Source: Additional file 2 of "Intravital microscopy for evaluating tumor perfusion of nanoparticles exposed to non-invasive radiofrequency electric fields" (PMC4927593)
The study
The authors combine confocal intravital microscopy with a portable radiofrequency (RF) device, to film small vessels of 4T1 breast tumors in living, isoflurane-anaesthetised female Balb/c mice before, during and after RF heating. The tumor, grown in the inguinal mammary fat pad, is exposed in a skin flap under a coverslip.

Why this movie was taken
It records the vascular tracer alone, before any RF power is applied. Alexafluor-647-labelled bovine serum albumin, a tracer of vascular flow, is injected slowly through a tail vein cannula. Single grayscale panel, 512 by 512 pixels; brightness reports the tracer. The imaging uses a 16X water-immersion lens and a thin optical section (under 1 µm). Breathing can move the tissue, and the operator may refocus during recording. No clock or scale bar is visible in the two frames supplied; the frame interval, pixel size and moment of injection within the file are not known.

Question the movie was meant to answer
Where does the injected tracer appear in the gland's small vessels, and how does its signal behave over time?

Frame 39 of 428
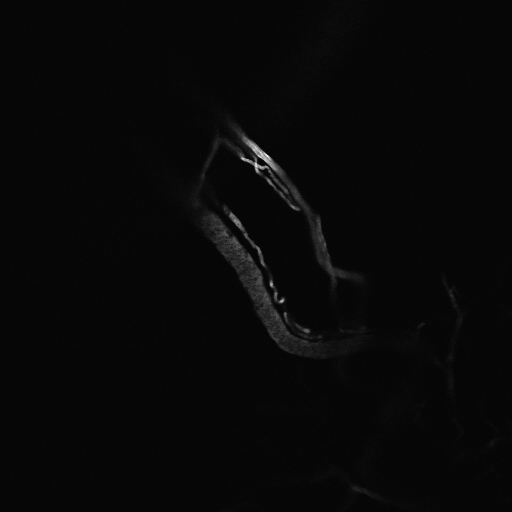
The system is the microcirculation of a living mouse mammary gland bearing a 4T1 tumor. Arterioles normally feed capillaries, where exchange occurs, and venules collect the blood. Endothelium holds back most albumin, so labelled albumin travels in the plasma and marks perfused lumens, while red cells exclude it; in many tumors, leakier walls let it seep out. With no RF power applied, this movie tests where the tracer goes, how long it stays in the vessels and whether it escapes.

The vessels stay dark for the first twenty frames. Tracer then appears at frame 21 in the narrow vessel, along its length within one scan, so this is probably the arteriole; capillaries beside it light by frames 23–24. The wide, curving vessel fills later, first as a faint stream along its capillary-side wall and across its width by about frame 30, as expected of a venule receiving unmixed capillary blood. The winding capillary beside it lights from its hooked end at frame 30 and throughout at frame 31, so its blood probably flows from the venule's bend toward the upper branch. At frame 38 the venule brightens about threefold in one scan, perhaps as tracer from longer paths arrives.

Fine dark speckling in the venule fits densely packed red cells. The tissue between vessels is nearly dark, so the walls are retaining the albumin with no obvious leak yet.

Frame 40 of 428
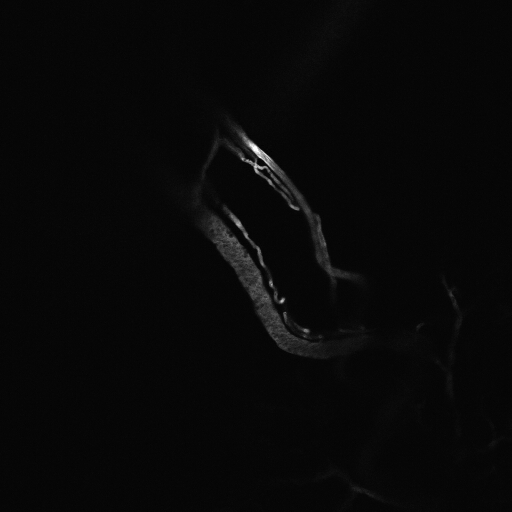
Tracer is still rising on the venous side. The venule brightens by about a quarter from one scan to the next, while the capillaries beside the arteriole do not change and the winding capillary gains only about a tenth. The layout is the same in both scans, so depth is unlikely to explain a rise confined mainly to the venule; more tracer is arriving from the tissue it drains.

The venule's dark speckling has rearranged while its walls stayed in place, as expected if red cells were replaced between scans; the pattern cannot be tracked from one frame to the next, so it gives no speed. In the wider end of the winding capillary, dark gaps in the tracer have smoothed out, probably because red cells moved on, which argues against a stalled segment.

The bright lane inside the arteriole persists and is slightly stronger, as a steady laminar stream of tracer-rich plasma would be. The tissue between vessels stays dark, so albumin still shows no visible leak.

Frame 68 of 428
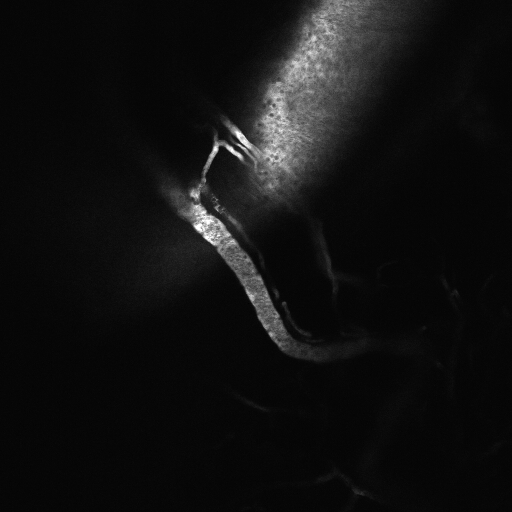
Tracer-rich plasma is now filling the venous side. By frame 50 the venule is almost three times as bright as at frame 40, while the arteriole and its capillaries keep nearly the same focus, so tracer arrival rather than depth explains the rise. The order remains arteriole, then capillary, then venule.

A much larger vessel also lights up, probably a collecting vein, but only as a band along its near side that widens slowly. No far wall is lit, so tributary blood carrying tracer probably runs as an unmixed stream within a wider lumen. Round, dark cells line the near wall, while the finer texture beside them keeps changing. Between frames 50 and 58 about three quarters of these cells recur in nearly the same places, where about a quarter would by chance. They are probably leukocytes adhering or moving very slowly beside flowing red cells, though no label identifies them.

From about frame 60 the focus shifts: the coiled capillaries fade as a thin branch meeting the venule sharpens, so their fading is not lost perfusion. Faint haze in line with the large vein is probably its out-of-focus continuation, not clear albumin leakage.

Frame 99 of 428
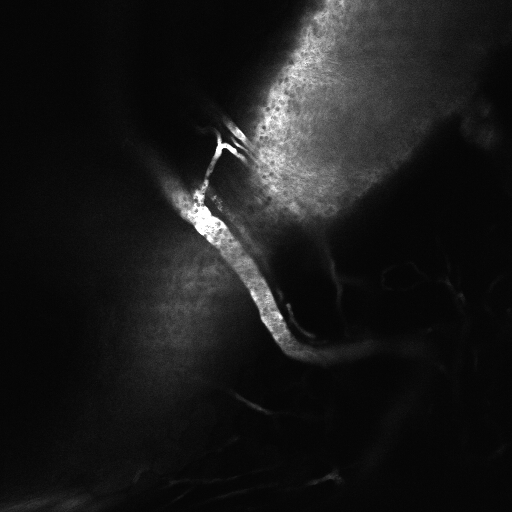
Tracer-rich blood now spreads across the large vein. Around frame 72 only its near side carries strong tracer; the far half then brightens step by step, nearest parts first, until the far wall emerges as a sharp border with dark tissue beyond. The branch and arteriole stay in the same focus from about frame 72 onward, so this widening is tracer arriving rather than refocusing. Blood from quickly reached tissue probably ran first along the near side, and blood from slower paths fills the rest without mixing fully. Albumin shows no obvious leak at the far wall.

The haze beyond the smaller venule briefly resolves into plasma dotted with dark, round cells, and similar faint texture lies between the two vessels. This supports my reading of the haze as the vein's continuation, probably passing beneath the venule. About half of the near-wall cells keep their places over eight frames, well above chance, so adherent leukocytes fit better than passing red cells.

The thin branch stays bright, and the venule brightens strongly from their junction onward late in the interval. The branch may be delivering tracer-rich plasma, but its flow direction remains unproven.

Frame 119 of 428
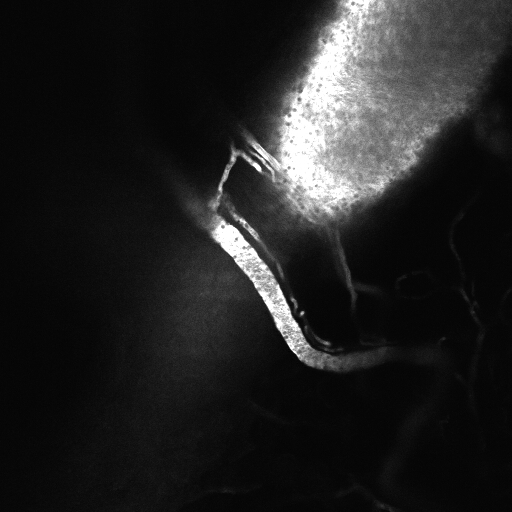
Tracer-rich plasma keeps accumulating in the vein while the focus holds until frame 118. Its near margin brightens gradually and its dimmer far side roughly doubles, probably because the slow injection is still raising plasma tracer and later-arriving blood is catching up. A sharper rise in the vein and venule follows at frame 119, but the tissue shifts and its focal plane changes then, so that jump cannot be read as a bolus.

The vein's bright margin now curves around its apparent end, where it probably leaves the section, while its centre stays dimmer. The unmixed near-side stream probably explains much of this difference, though fewer red cells near the wall or scattering by overlying blood could add to it. The fine texture inside the vein changes, fitting flow, while most of the round cells at its near wall stay put.

A thin vessel beside the venule resolves into a lumen containing dark gaps, probably red cells. The venule brightens along its length while the branch dims, but both changes accompany the new focus and say little about whether one feeds the other.

The haze beyond the venule fades with the focal change, favouring out-of-focus vein over leaked albumin. The surrounding tissue remains dark.

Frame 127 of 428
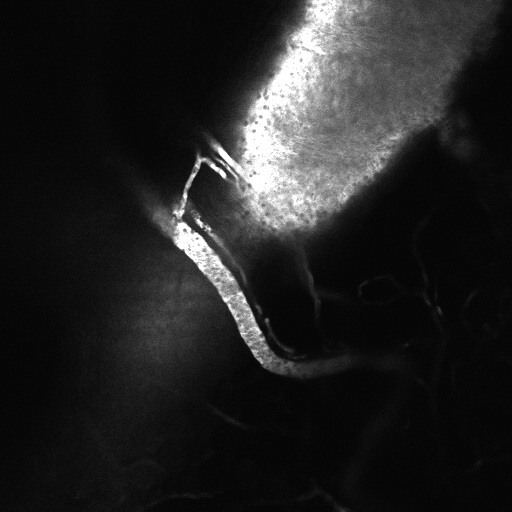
The animal's breathing is probably moving the whole vascular bed while perfusion continues. At one moment the venule, its companion vessel and a separate thin vessel all kink at the same level, then straighten. Separate vessels would not constrict in register like this, so the tissue was displaced during a scan. By the end the network has shifted sideways and changed depth, but its layout holds.

Midway, fine parallel vessels resolve along the vein's rounded end and run into the thin vessel beyond. Their layout is that of the arteriole that received tracer first and the capillaries beside it, so the arteriole crosses past the vein and does not drain into it. As these fade, the branch at the venule's upper end brightens again, so its earlier dimming was focal.

Texture inside the vein keeps changing, consistent with flow, but about half of the round dark cells along its near wall hold their places when the same plane is in view, more than chance allows. They are probably adherent leukocytes. A broad glow beside the venule strengthens slightly, but it varies with depth and has no distinct leak point, so out-of-focus light is likelier than escaped albumin.

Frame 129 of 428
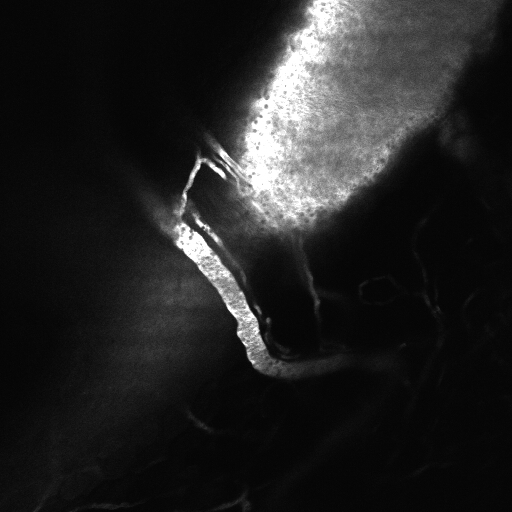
Blood keeps flowing while another breath probably begins to move the tissue partway through the current scan. The venule develops a sharp notch low on its length, and its companion vessel jogs at the same level. Below this, fine vessels are displaced progressively farther toward the venule's side, while the vein and upper venule hold their places. Confocal scanning records the tissue line by line, so the later lines caught a growing displacement; a local constriction would not carry separate vessels with it.

Small dark specks in the vein and venule rearrange between scans, and gaps in the companion vessel's tracer change too, as passing red cells would produce. The larger round cells at the vein's near wall behave differently: about a dozen of some twenty stay in place over the interval, far more than chance, so they are probably adherent leukocytes.

A short bright segment sharpens along the vein's rounded end, in line with the parallel vessels, as expected of the arteriole running past the vein. The diffuse glow beside the venule shows no distinct leak.

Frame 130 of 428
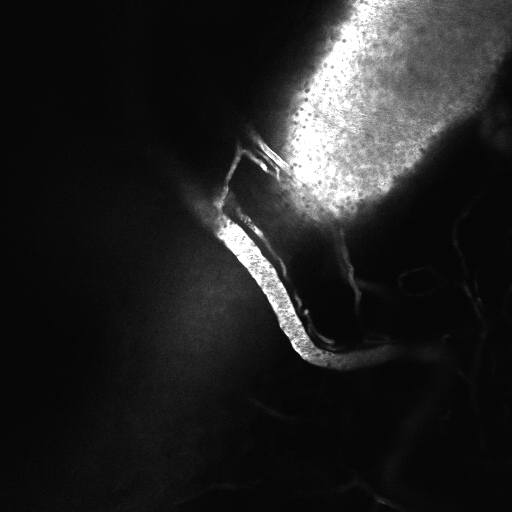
Breathing probably carries the vascular bed back the other way: vessels shift together toward the vein's side, and the lower fine vessels move farthest. The venule's notch disappears and its wall runs smooth, supporting scan-time motion over constriction.

Once this shared shift is allowed for, a row of at least five or six dark, round cells along the vein's near wall keeps almost the same spacing, even though the tissue has moved. These cells are probably leukocytes adhering or moving very slowly, although crowded red cells in nearly stagnant wall plasma would look similar without a leukocyte label. Inflammation from the tumor or surgical skin flap could make the endothelium stickier, but no such signal is shown here.

Streaks inside the vein and tracer gaps in the companion vessel still change, fitting continued flow. The glow beside the venule weakens with movement, showing no accumulating albumin leak.

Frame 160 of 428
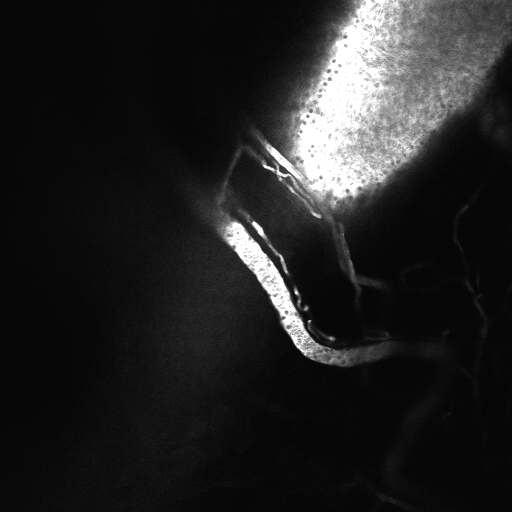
Perfusion continues while the optical section gradually moves to another depth, revealing how the small vessels pass the vein. The fine parallel vessels lengthen into view along the vein's rounded end as that end recedes and the branch at the venule's upper end dims; opposite changes in neighbouring vessels fit refocusing or tissue drift, not new growth or lost flow.

The wider, straight member is continuous with the thin vessel beyond the vein: it is the arteriole that filled first, running past the vein. The crooked capillary beside it resolves with small side connections, probably part of a local exchange network.

Dark, round cells still line the vein's near wall. Between frames 140 and 160 about seventy percent recur in the same places, against a quarter to a third by chance and a fifth in the vein's interior. They are also about one and a half times as wide as the small specks in the stream. Leukocytes firmly attached to the endothelium fit this best; rolling neutrophils in mouse muscle venules move about 55–64 µm per second (PMC3603207) and should not keep such an arrangement. The broad glow beside the venule weakens and the tissue stays dark, so albumin shows no accumulating leak.

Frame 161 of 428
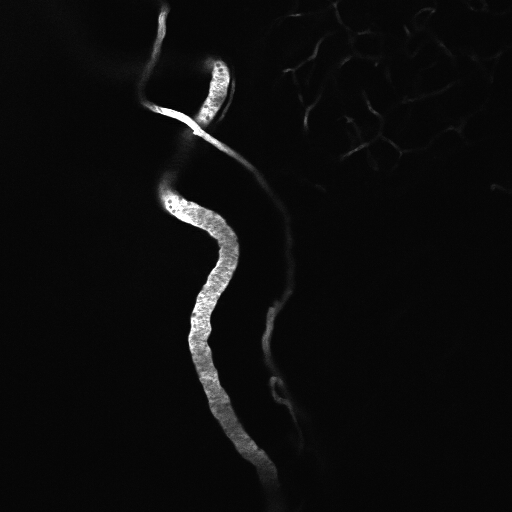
Tracer-filled plasma is also perfusing a second vascular bed. No vessel could rearrange this completely in one frame, so the view has moved to another site or the recording was cut, and brightness cannot be compared across the change.

A wide, winding vessel, probably a venule, carries densely packed red cells seen as dark speckling. It seems to dip out of the section where a narrower, smoother vessel crosses, because faint blur links its two segments. The narrow vessel is probably an arteriole running with it, though a single view gives no flow direction. Round dark cells cluster near the dipping ends, where the section probably grazes the wall. This supports a slow layer of cells near the wall, but does not separate leukocytes from red cells.

Farther off, fine capillaries form a polygonal mesh around dark spaces, probably fat cells of the mammary pad. The tissue between vessels is dark, so albumin shows no obvious leak here either.

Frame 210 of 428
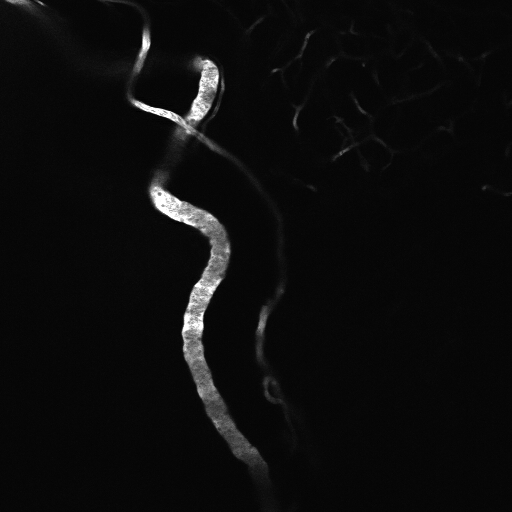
Perfusion continues while depth changes, rather than altered blood supply, drive most of the brightness shifts. The venule's lower segment brightens strongly as its upper segment and the arteriole's near end fade, then the pattern largely reverses in a single step around frame 188. Scans taken at similar depth before and after have almost the same brightness, so plasma tracer is steady. Several times the lower ends of both vessels vanish at one level and return, fitting breaths during the scan rather than stopped flow.

In the bright phase, discrete dark cells appear along the venule's bend; once it dims, streaks replace many of them. The section probably moved from plasma-rich blood near the wall into the faster, cell-dense core, where scattering may also dim the tracer. While the wall is in view, about sixty to eighty percent of the round cells at the bend stay in place over several frames, so some are probably leukocytes attached to this venule too.

Changing bright and dark lanes inside the arteriole fit moving red cells and plasma, though direction remains unproven. By the end, more of its upper course enters the section. Tissue between vessels stays dark, showing no visible albumin leak.

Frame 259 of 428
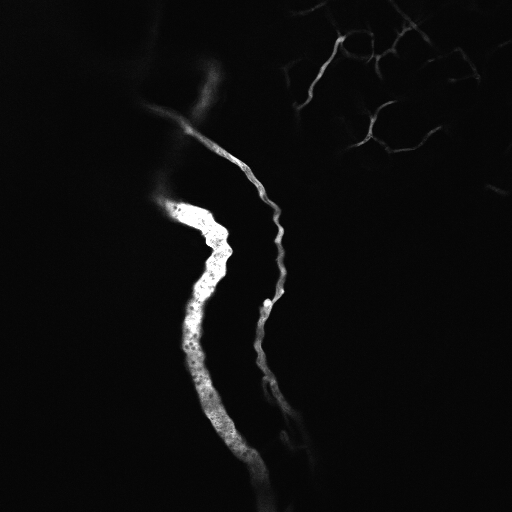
Perfusion looks steady for most of this interval, then a late change in depth brings a different part of the vascular bed into the section. The venule's upper segment first narrows and shows discrete, round dark cells, then blurs away with the arteriole's near end. This sequence fits a section reaching the vessel's edge, where slow cells are scanned clearly, and supports my wall-layer reading.

The lower venule brightens strongly and similar cells appear along it, probably for the same reason, so this need not mean more tracer is arriving. The arteriole's lower course now resolves as a continuous lumen that passes the small loop and tapers into fine branches, strengthening but not proving its arterial identity. Its new waviness and the venule's jagged bend occur at similar levels, so breathing or vibration during the scan is likelier than constriction.

Changing lanes within the arteriole fit flow. Different capillaries of the mesh sharpen while the spaces between them stay dark, so albumin shows no visible leak.

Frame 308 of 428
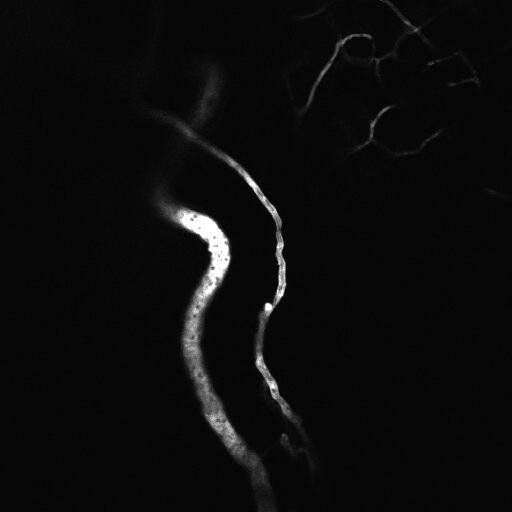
Perfusion continues through repeated large tissue displacements, probably breaths. Several times the arteriole and upper capillary mesh nearly disappear while other vessels enter and the venule extends farther into the section; the original layout then returns, so flow was not lost. At one such moment dense speckling fills the venule's upper bend, whereas separate round dark cells dot bright plasma there between breaths. This fits the section reaching the crowded core and then returning to the wall layer. Most of these round cells hold their places from scan to scan, about sixty to eighty-five percent over four frames, far above chance, so cells attached to the wall, probably leukocytes, are likelier than red cells passing with the flow.

The venule's jagged bend smooths out, supporting scan-time motion. Gentle bends in the arteriole recur across scans, so I was wrong to attribute all its waviness to motion; some is probably real tortuosity.

Late on, the lower venule dims as the arteriole's lower course brightens and its lanes sharpen, probably another depth change. The bright round spot at the arteriole's kink stays put, so it is probably a side branch or loop cut end-on rather than a moving clump or leak. The surrounding tissue stays dark.

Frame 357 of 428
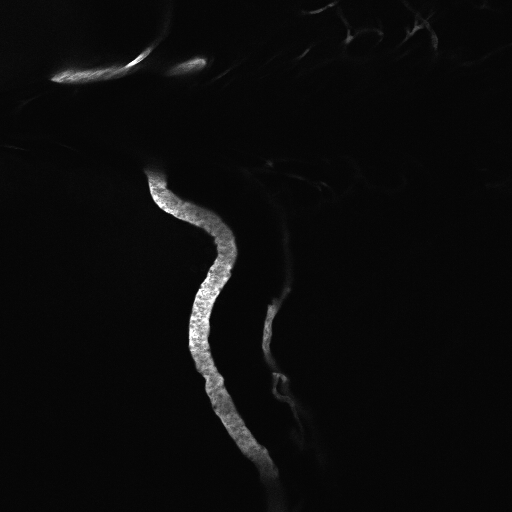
Perfusion continues as the section moves deeper into the venule, until a large displacement, probably a breath, brings other vessels into view. First the upper bend's sparse round cells give way to dense speckling, and the zone of separate dark cells moves down the vessel. The zone follows depth rather than one wall site, which supports a layer of cells at the wall over a crowded, moving core. Within the bend about seventy percent of the dark cells recur in place over ten frames, far above chance, so many are probably attached rather than rolling.

The bright spot at the arteriole's kink lengthens into a stub joined to its lower course, so it is probably a sharp bend or loop cut end-on. Lower down, a small hairpin resolves.

In the latest scan, the venule is dimmer, speckled throughout and longer, while the arteriole's upper course vanishes. The upper vessels are streaked or replaced but the lower ones stay nearly in place, so the tissue was probably settling back during the scan and flow was not lost. The surrounding tissue stays dark, with no visible albumin leak.

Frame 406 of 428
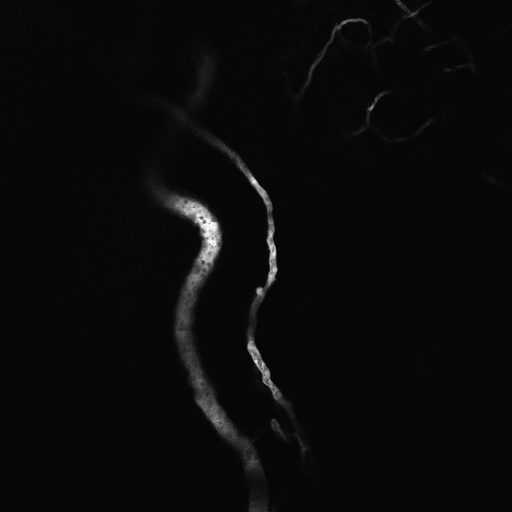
Perfusion continues as the tissue settles back from the breath: the arteriole's upper course, the venule's far segment and the capillary mesh return in their old arrangement, confirming that their flow was not lost. The venule is again as bright as before, sharp-walled and densely speckled, so crowded red cells need not dim the tracer.

A second, abrupt change around frames 378–380 softens most of the venule while the arteriole's lower course sharpens, and depth explains it: frame 380 is nearly as bright as earlier scans of the same layout. Afterward the signal itself falls. By frame 406 the arteriole, capillary mesh and venule are all about a fifth to a third dimmer than earlier scans at matching depth, so less tracer signal is reaching the detector from every vessel. The bright spot at the arteriole's kink becomes round again, supporting a bend or loop cut end-on. A thin vessel now seems to link the small hairpin to the lower venule, perhaps a draining capillary, though it later fades and flow direction is unseen.

At the venule's bend over half of the dark round cells recur in nearly the same place. In one pair the gap closes slowly from about two cell widths to one, as an attached leukocyte crawling along the endothelium would do. The surrounding tissue stays dark, with no visible albumin leak.

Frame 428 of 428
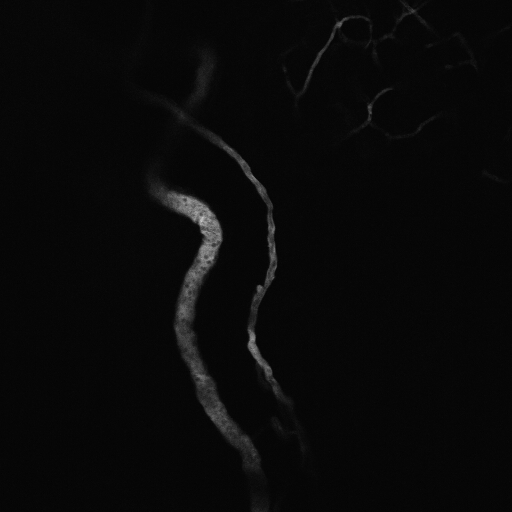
Perfusion continues to the end of the recording, but the tracer signal is fading in every vessel. By the last frame the arteriole, the capillary mesh and the venule are each only about half as bright as in earlier scans of the same layout, so depth cannot explain the loss. Falling plasma tracer after the injection stops would produce this, although lower illumination or drying of the immersion water would also dim all vessels together; bleaching is less likely in blood that is continually replaced.

The section also moves deeper into the venule's bend. There, separate round dark cells in bright plasma give way to dense, finely streaked red cells, and the round cells now appear farther down the vessel, which again favours a wall layer over a faster core. About half or more of the dark cells at the bend stay in place over ten frames, as attached leukocytes would, without proving their identity. The kink's bright spot lengthens into a stub again, supporting a bend or loop. Brief loss of the venule's lower end, and later matching jogs in both vessels, fit breaths during scanning.

Tissue between vessels stays dark: labelled albumin remains visibly confined to perfused lumens, although slow leakage below detection cannot be excluded.

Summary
Flowing plasma carries labelled albumin through mammary microvessels, whose endothelium slows its escape. Red cells exclude the tracer and appear as dark speckles. Times are frame numbers because the interval is unknown.

The vessels are dark to frame 20. Tracer enters the arteriole at frame 21, capillaries beside it by frames 23–24, and the venule as a wall-hugging stream from about frame 24, filling its width by frame 30. The venule then brightens steeply from frame 38 to about 55. The large vein lights from about frame 42, first as a band along its near side, and its far side fills only between about frames 72 and 119, with focus unchanged until 118. Arteriole, capillary, venule, vein is therefore the observed order. One capillary also shows a filling front at frames 30–31, although flow direction elsewhere is unresolved.

At frame 161 the view changed to another site, where a probable arteriole, a venule and a capillary mesh stayed perfused through frame 428. Breathing and depth changes caused most shifts there until about frame 380; after that the signal fell in every vessel.

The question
Largely answered. Tracer appears inside an arteriole, capillaries, a venule and a large vein at the first site, in that order, and rises until about frame 120, then levels off. At the second site its brightness at matched depth is steady from about frame 165 to 377, although the brightest vessels saturate, and then falls to about half by frame 428 in arteriole, mesh and venule alike. Falling plasma tracer is one explanation, but lower illumination or poorer optical coupling would look the same, so no clearance rate follows. Tissue between vessels stays mostly dark; the diffuse glow at the first site resolves at times into cell-dotted plasma of the vein beneath and does not behave like an accumulating leak. Slow leakage remains untested.

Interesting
First, round dark cells, wider than the specks in the stream, stay attached to the walls. Along the large vein about seventy percent recur in place between frames 140 and 160, far above chance and unlike the vein's interior. Many at the second venule's bend also hold still, and in one pair the gap slowly closes (frames 390–404). Adherent, occasionally crawling leukocytes are likely. Confidence is high that cells are held at the wall, moderate on identity. Labelled anti-CD45 or anti-Ly6G would settle it.

Second, tracer fills both the venule and the vein from one side, and the vein's near side remains brighter to frame 160. Tributary blood reached by tracer early probably travels as an unmixed stream. Confidence is high for the lopsided filling, but low that streaming alone explains the lasting difference, since vessel tilt, fewer red cells or scattering could add to it. Depth stacks with an evenly circulating second tracer would separate them.

Third, the second site has a paired arteriole and venule and a mesh around probable fat cells (frames 161–428). These may be host vessels beside the tumor, which would help explain why no albumin leak is visible. Confidence is moderate. Fluorescent 4T1 cells, a fat-cell stain and longer leakage measurements inside and outside the tumor would test it.

